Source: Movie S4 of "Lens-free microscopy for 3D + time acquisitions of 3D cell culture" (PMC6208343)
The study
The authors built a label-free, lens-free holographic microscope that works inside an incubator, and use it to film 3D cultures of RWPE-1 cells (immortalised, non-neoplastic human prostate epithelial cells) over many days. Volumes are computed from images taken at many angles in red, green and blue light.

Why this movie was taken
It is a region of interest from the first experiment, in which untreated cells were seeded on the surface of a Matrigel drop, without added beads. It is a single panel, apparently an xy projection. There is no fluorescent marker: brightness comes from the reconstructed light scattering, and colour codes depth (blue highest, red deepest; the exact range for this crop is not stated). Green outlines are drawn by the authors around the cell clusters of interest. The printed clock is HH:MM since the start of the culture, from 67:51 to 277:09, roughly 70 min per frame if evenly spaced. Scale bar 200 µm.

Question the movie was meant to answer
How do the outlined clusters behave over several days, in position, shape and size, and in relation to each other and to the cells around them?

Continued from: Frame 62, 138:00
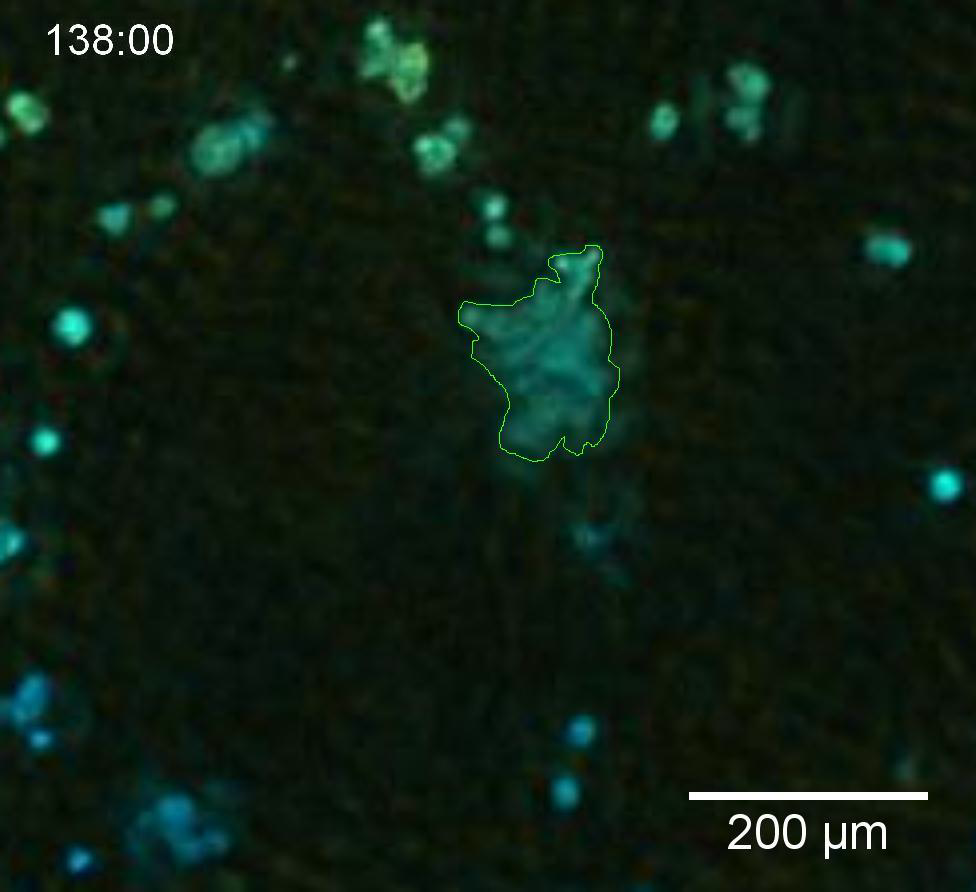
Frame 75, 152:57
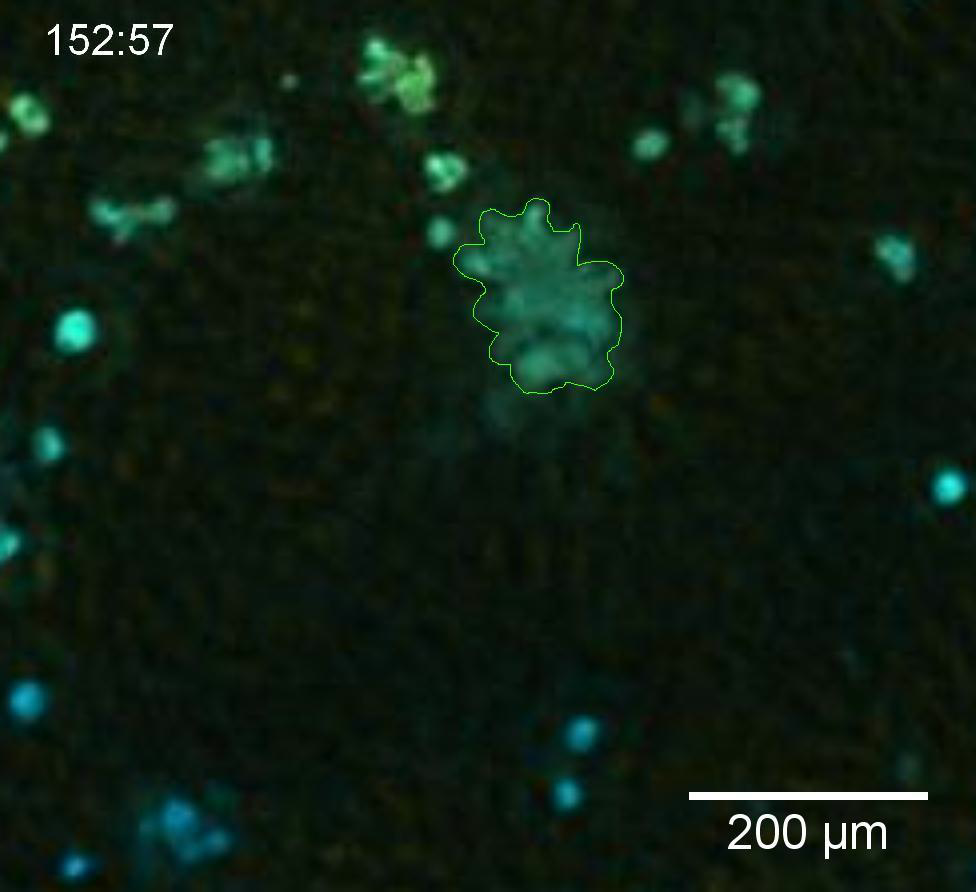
The merged cluster keeps crawling toward the central cells, but it now swaps its few long arms for short lobes around its margin. One arm withdraws by 140:18. The other's bright tip holds nearly still until 146:03 while the rear creeps in about 20 µm. The tip then advances some 25 µm by 148:21, and the rear follows faster, about 55 µm in all. This supports reach, hold and haul. The tissue's depth signal shifts toward that of the cells ahead, so it is probably following the drop's slope.

Of the pair ahead, one cell no longer stands apart by 142:36 and the other by 144:54, when a front lobe occupies its place, so both were probably incorporated. A knob then sticks out of the flank at 149:30 and a single body lies just beyond that spot at 150:39; by 152:57 one lies nearer the front. It was probably shed and crawled about 45 µm, though two different cells could explain this.

The group ahead compacts and shifts some 15–20 µm inward. Elsewhere, two singles link into a strand. The cluster's little-changed span suggests that incorporated cells pack in, perhaps in depth.

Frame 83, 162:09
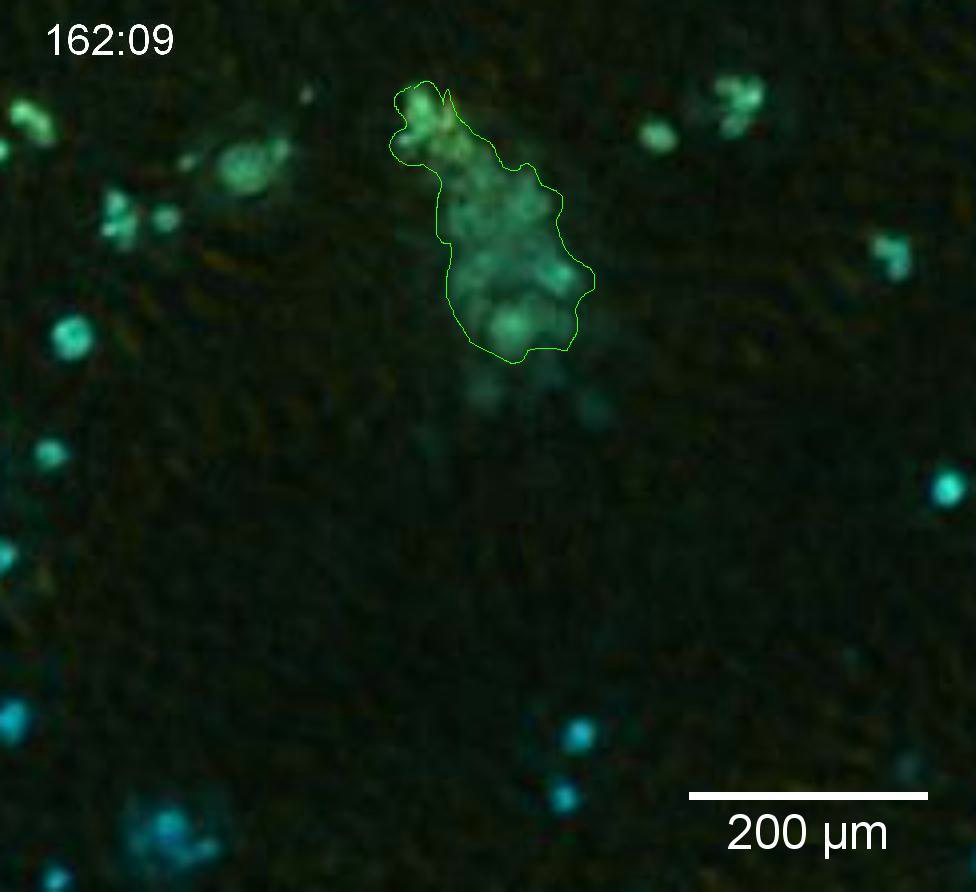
The merged cluster captures a whole neighbouring group, first clearing the cells between them and then linking across the remaining gap. The single body beside its flank meets the small group ahead by 154:06. By 156:24 neither stands apart and the cluster has a new front lobe, so both were probably incorporated. One small body lies just off that lobe at 157:33, then seems reattached, so some contacts remain weak.

The larger group ahead shifts about 25 µm toward the cluster by 158:42, before visible joining, which suggests matrix-transmitted pull or mutual migration. By 161:00 a neck joins them, making a body about 245 µm long. The neck thickens by 162:09, probably as cadherin contacts expand and cells enter it. The rear has advanced only about 25 µm, so hauling has barely begun.

A body appears beside the rear flank at 161:00 and is gone by 162:09; shedding with recapture or a passing cell could explain it. Elsewhere, the two-single strand breaks again.

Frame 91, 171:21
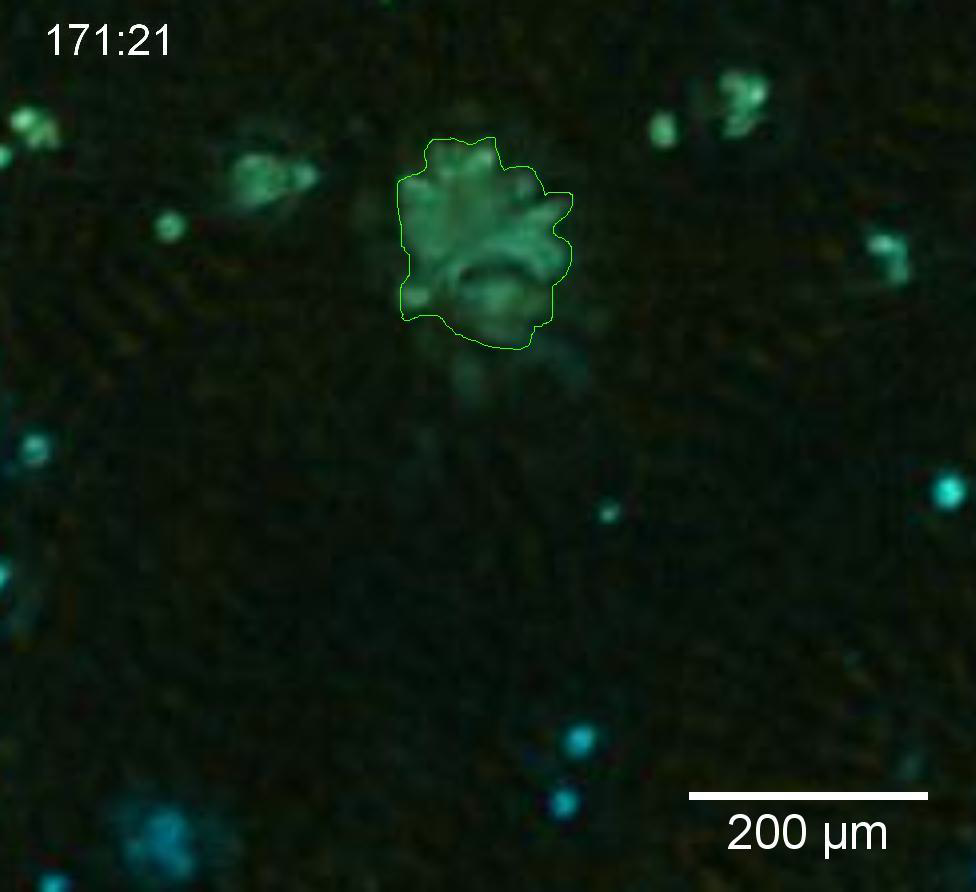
The merged cluster now pulls its captured group back into itself rather than using it as a towline. The front retreats about 40 µm by 166:45 while the rear slackens outward, and the rear draws in only after 167:54. A small front tip re-extends at 169:03 and fails to hold, withdrawing by 171:21. The neck disappears and the body shortens from about 245 to 180 µm, now lobed and about 145 µm wide. Its projected area hardly changes, so this is the captured cells being rearranged into a rounder mass, not lost. Probably actomyosin tension and spreading cadherin contacts outweighed the captured group's grip on the matrix. A dark-rimmed rounded domain persists near the rear; it could be a packed subgroup or an early cavity, which scattering cannot distinguish.

Outside, a large rounded body vanishes between 165:36 and 166:45, and a small group dwindles and is gone by 170:12, neither visibly joining a neighbour, so these cells probably detached. Faint bodies also appear briefly in empty areas. Some earlier "shed and recaptured" bodies may therefore have been loose passing cells. The nearest rounded cluster shifts about 15 µm toward the merged body.

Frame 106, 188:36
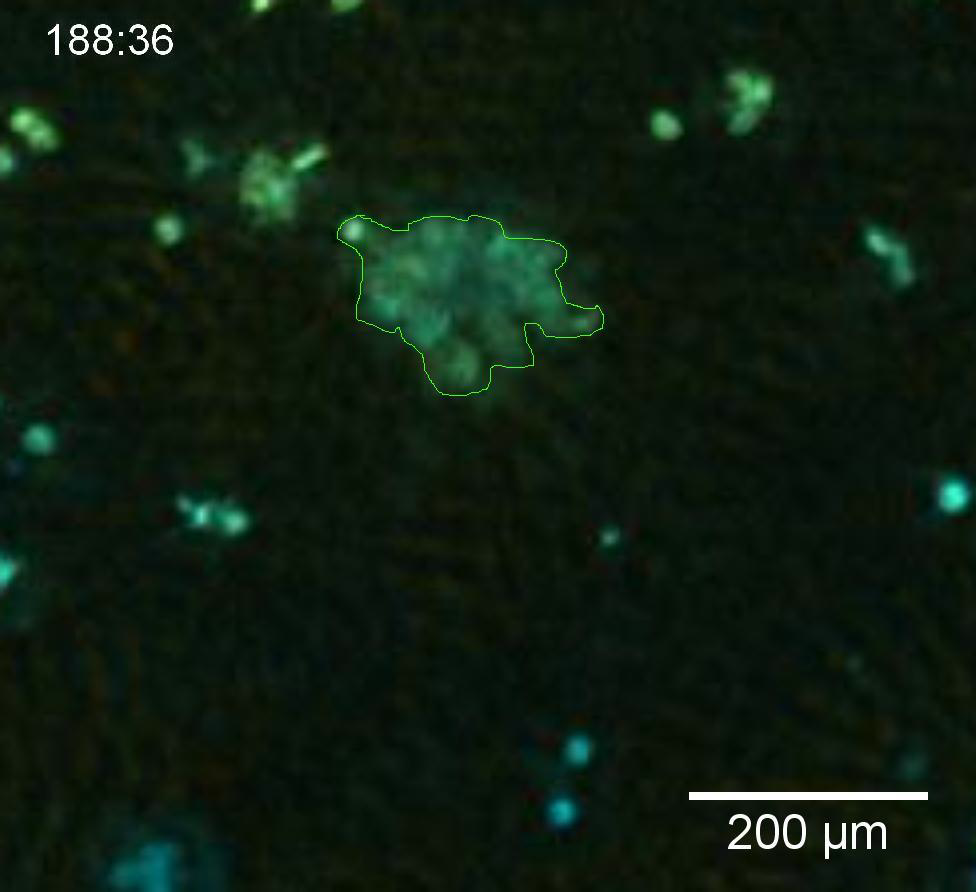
The merged cluster reverses direction, then spreads sideways. Its former front retreats about 40 µm by 180:33 while the former rear bulges out by a similar distance by 182:51, so the tissue shifts back rather than simply contracting. Faint bodies just beyond that rear are lost to view as it advances, probably incorporated. The winning anchors have presumably switched sides, with integrin grip failing at the old front while actomyosin pulls it in.

After 185:09 the front withdraws another 25 µm and two arms extend from opposite flanks, widening the body to about 220 µm, arms included. One, with a bright tip cell probably drawn from the margin, points toward the neighbouring rounded cluster, some 35–40 µm short of contact.

That neighbour also loses its smooth outline, with small bodies and a rod-like cell radiating from it. Elsewhere, cells appear in an empty area and gather into a short strand, probably migrants from another depth.

The dark-rimmed domain is no longer distinct after 173:39, which favours transient packing over a stable lumen.

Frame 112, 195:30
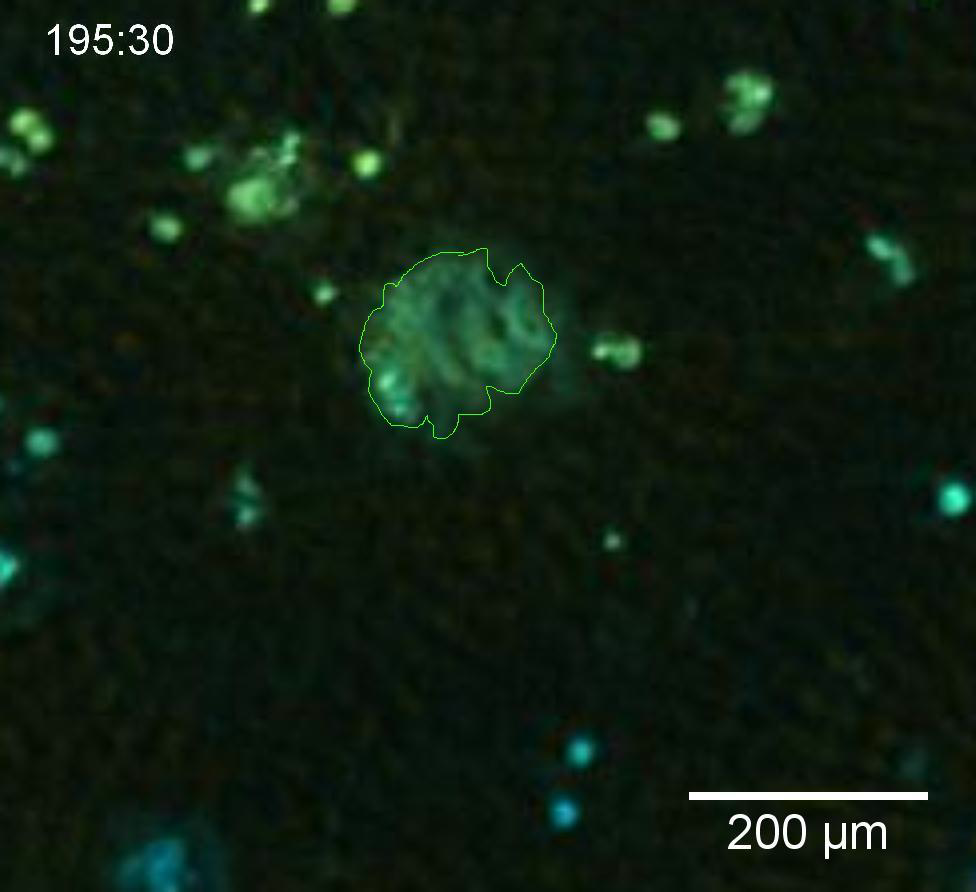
The merged cluster's sideways reach fails on both flanks: it rounds up and moves off without its neighbour. The arm facing the neighbouring rounded cluster shortens, re-forms as a small knob at 192:03, and is gone by 193:12. The opposite margin bulges out about 20 µm by 190:54, before the arm side draws in about 30 µm. The gap to the neighbour therefore widens from about 40 to 100 µm, arguing against steady attraction.

The other arm is absorbed by 190:54, then extends again to a bright tip at 194:21. By 195:30 a small group lies at that spot while the flank has pulled back some 35 µm. These were probably anchored tip cells whose cadherin contacts gave way before their matrix grip, one of the clearer cases of shedding. A small body off the other flank has a less certain origin.

Curved dark and bright bands persist inside from 193:12, perhaps aligned cells, folds or early cavities. The neighbour loosens further.

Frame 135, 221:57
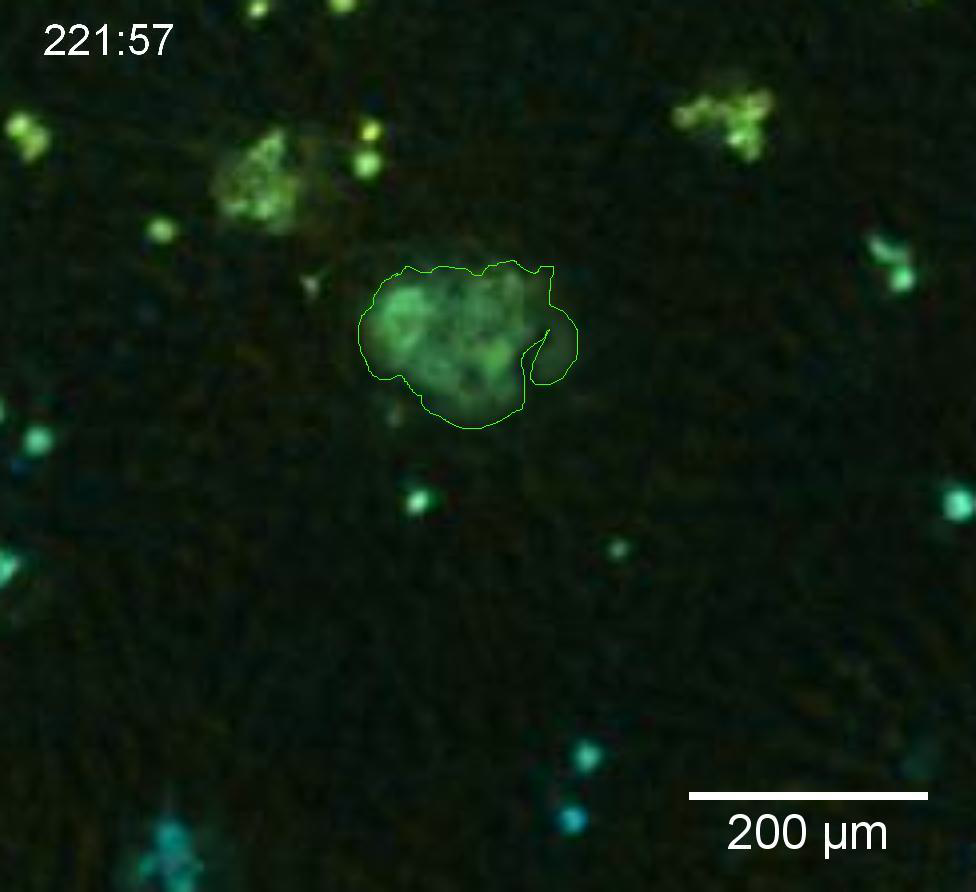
The merged cluster reaches for a neighbouring cell twice, but each time the cell stays put and the tissue returns almost to where it began. By 200:06 it bulges about 40 µm from one flank, and that protrusion gives way to an arm aimed at the small body that appeared off this flank at 195:30. At 208:09 the arm encloses that cell while a second, knob-ended arm extends opposite, so the body spans about 250 µm. By 209:18 both arms have withdrawn and the cell stands alone again, in the same place. A second arm reaches it at 212:45 and 213:54, and by 215:03 it is free once more. Probably its cadherin contact with the cluster failed before its integrin grip, so anchoring alone does not produce hauling. The cell has shrunk and roughened by 221:57.

The cluster ends rounded, without clear growth, and still about 90–100 µm from its neighbour. The curved internal bands have become a shifting mottle, favouring rearranging cells over stable lumens.

The group shed at 195:30 shows what escaping cells can do. Its two bodies part and meet repeatedly, leave a small remnant behind, travel about 190 µm in 11.5 h, roughly 17 µm/h, and by 207:00 join a farther group, which takes in an adjacent single by 209:18. The neighbour also takes in a body, by 215:03. The merged cluster is therefore a source of recruits for others as well as a sink.

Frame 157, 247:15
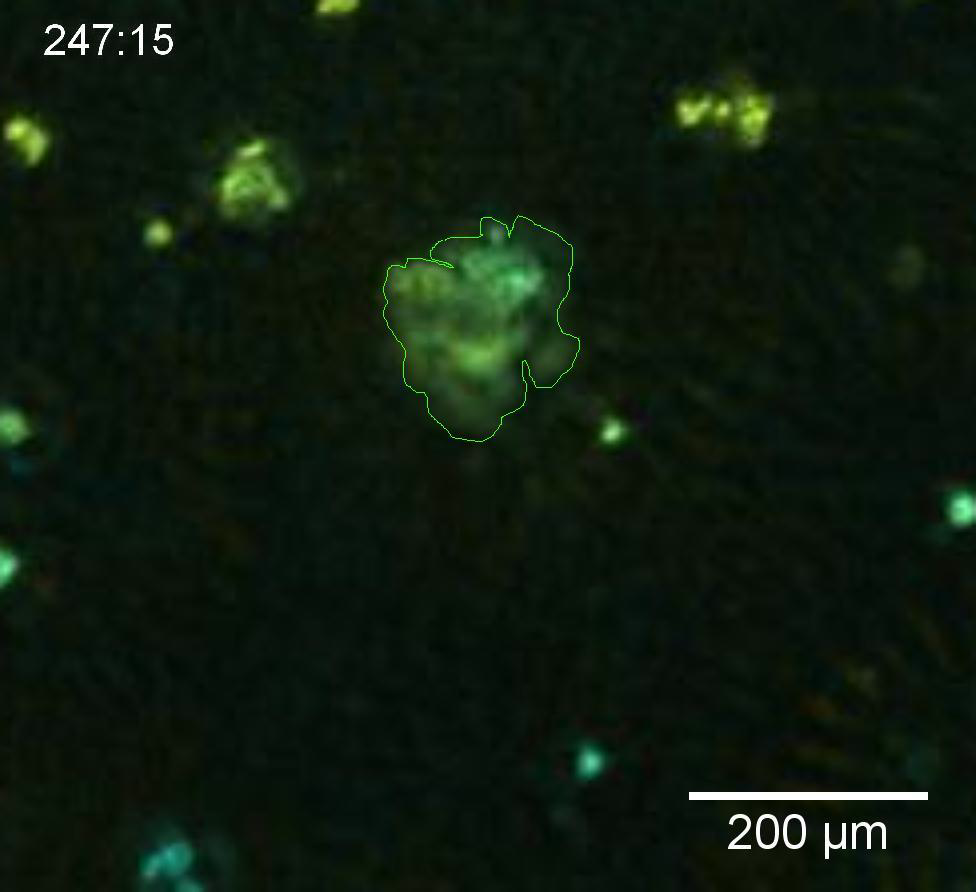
The merged cluster stops travelling and reshapes in place. Its centre shifts only about 20 µm in 25 hours, while the body changes from roughly 185 by 140 to 165 by 190 µm, mostly after 230:00. One margin draws in while another bulges, so cells are probably rearranging by exchanging cadherin contacts without one anchored front winning. Its interior separates into patches of differing depth signal, suggesting folding or sliding cell groups rather than a central lumen.

The cell left behind by the failed arm is gone by 223:06 without visibly joining anything; having already shrunk, it probably died or detached.

The sharpest change is shared. Between 232:18 and 233:27 several singles and a pair shift or vanish together, while larger groups stay put, and the full-field film of this culture loses small bodies everywhere in that same interval. Something outside the cells, perhaps a medium change or a knock, probably dislodged weakly attached ones. The cluster's outline and interior also jump in this step, so part of its reshaping may be passive.

A bright single beside the neighbouring cluster disappears in that step as a bright-tipped knob appears on the merged one. At 234:36 a bright body lies just off a smaller knob, and by 235:45 it no longer stands apart. It may have been captured, but its identity across the disturbance is uncertain. A branched, spindly form beside the cluster at 234:36 could be stretched cells, or one moving during the multi-angle scan. The neighbouring cluster compacts, still about 95 µm away.

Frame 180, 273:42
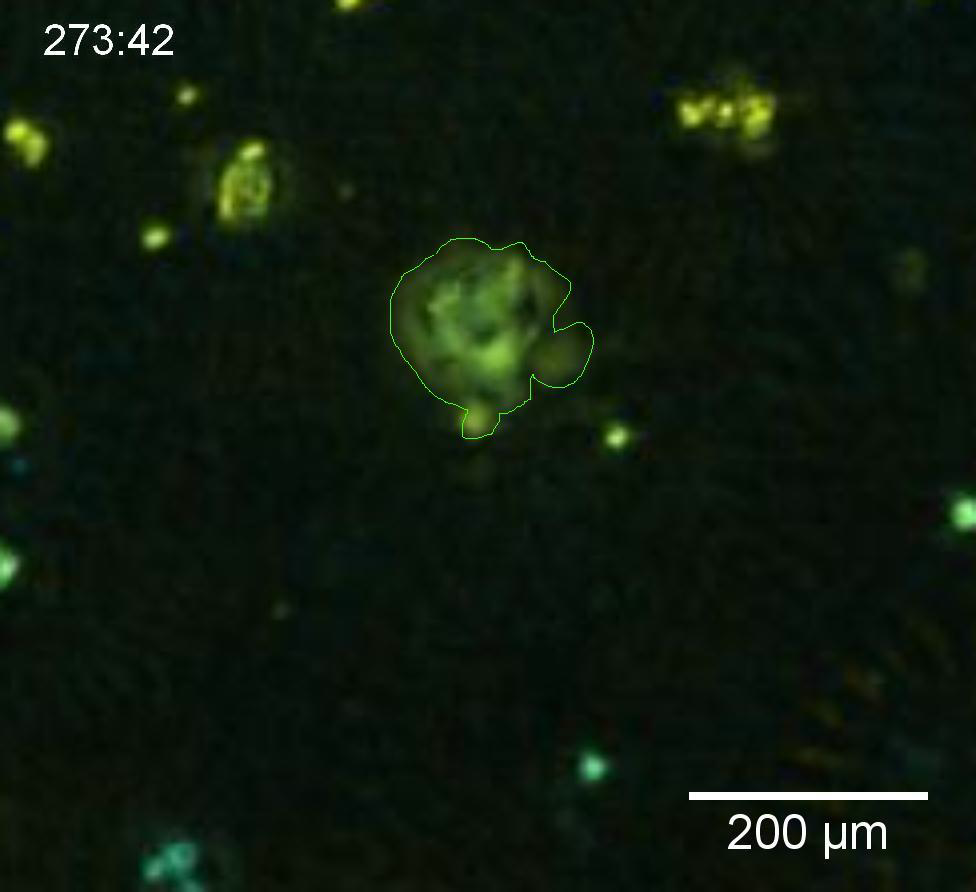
The merged cluster keeps probing in several directions but gains no ground, and it ends as a rounder, more uniform body. Many contacts at its margin are fleeting. A bright body hangs off one flank at 250:42, sits against it at 251:51 and is gone by 253:00; bright or spindly bodies touch opposite flanks at 254:09 only. At 258:45 a thread some 95 µm long joins the margin to a spindly body, and at 259:54 a strand points toward the neighbouring cluster without reaching it. Each lasts one frame. Passing motile cells probably touched without stabilising cadherin contacts, though brief protrusions of the cluster's own cells remain possible.

By 261:03 the mass leans toward the neighbour. Then, between 263:21 and 264:30, it makes its most abrupt reshaping: a broad lobe swings out the other way, spanning about 210 µm, and the higher-lying cells shift some 50 µm with it. The lobe is gone by 266:48, and its distinct depth signal fades afterwards, so those cells probably folded or slid in among the rest. Integrin grip there probably did not outlast actomyosin pull and tissue surface tension. A bright knob formed on another margin by 265:39 instead persists.

The main body finishes about 150 µm across, its centre almost unmoved. One smooth, weakly scattering side bud, about 50 µm wide, persists throughout; it could be a packed subgroup or a fluid-filled cyst.

Spindly forms reappear briefly at 269:06, while nearby singles hold still, so they are probably passing cells rather than a general disturbance. The neighbouring cluster compacts further.

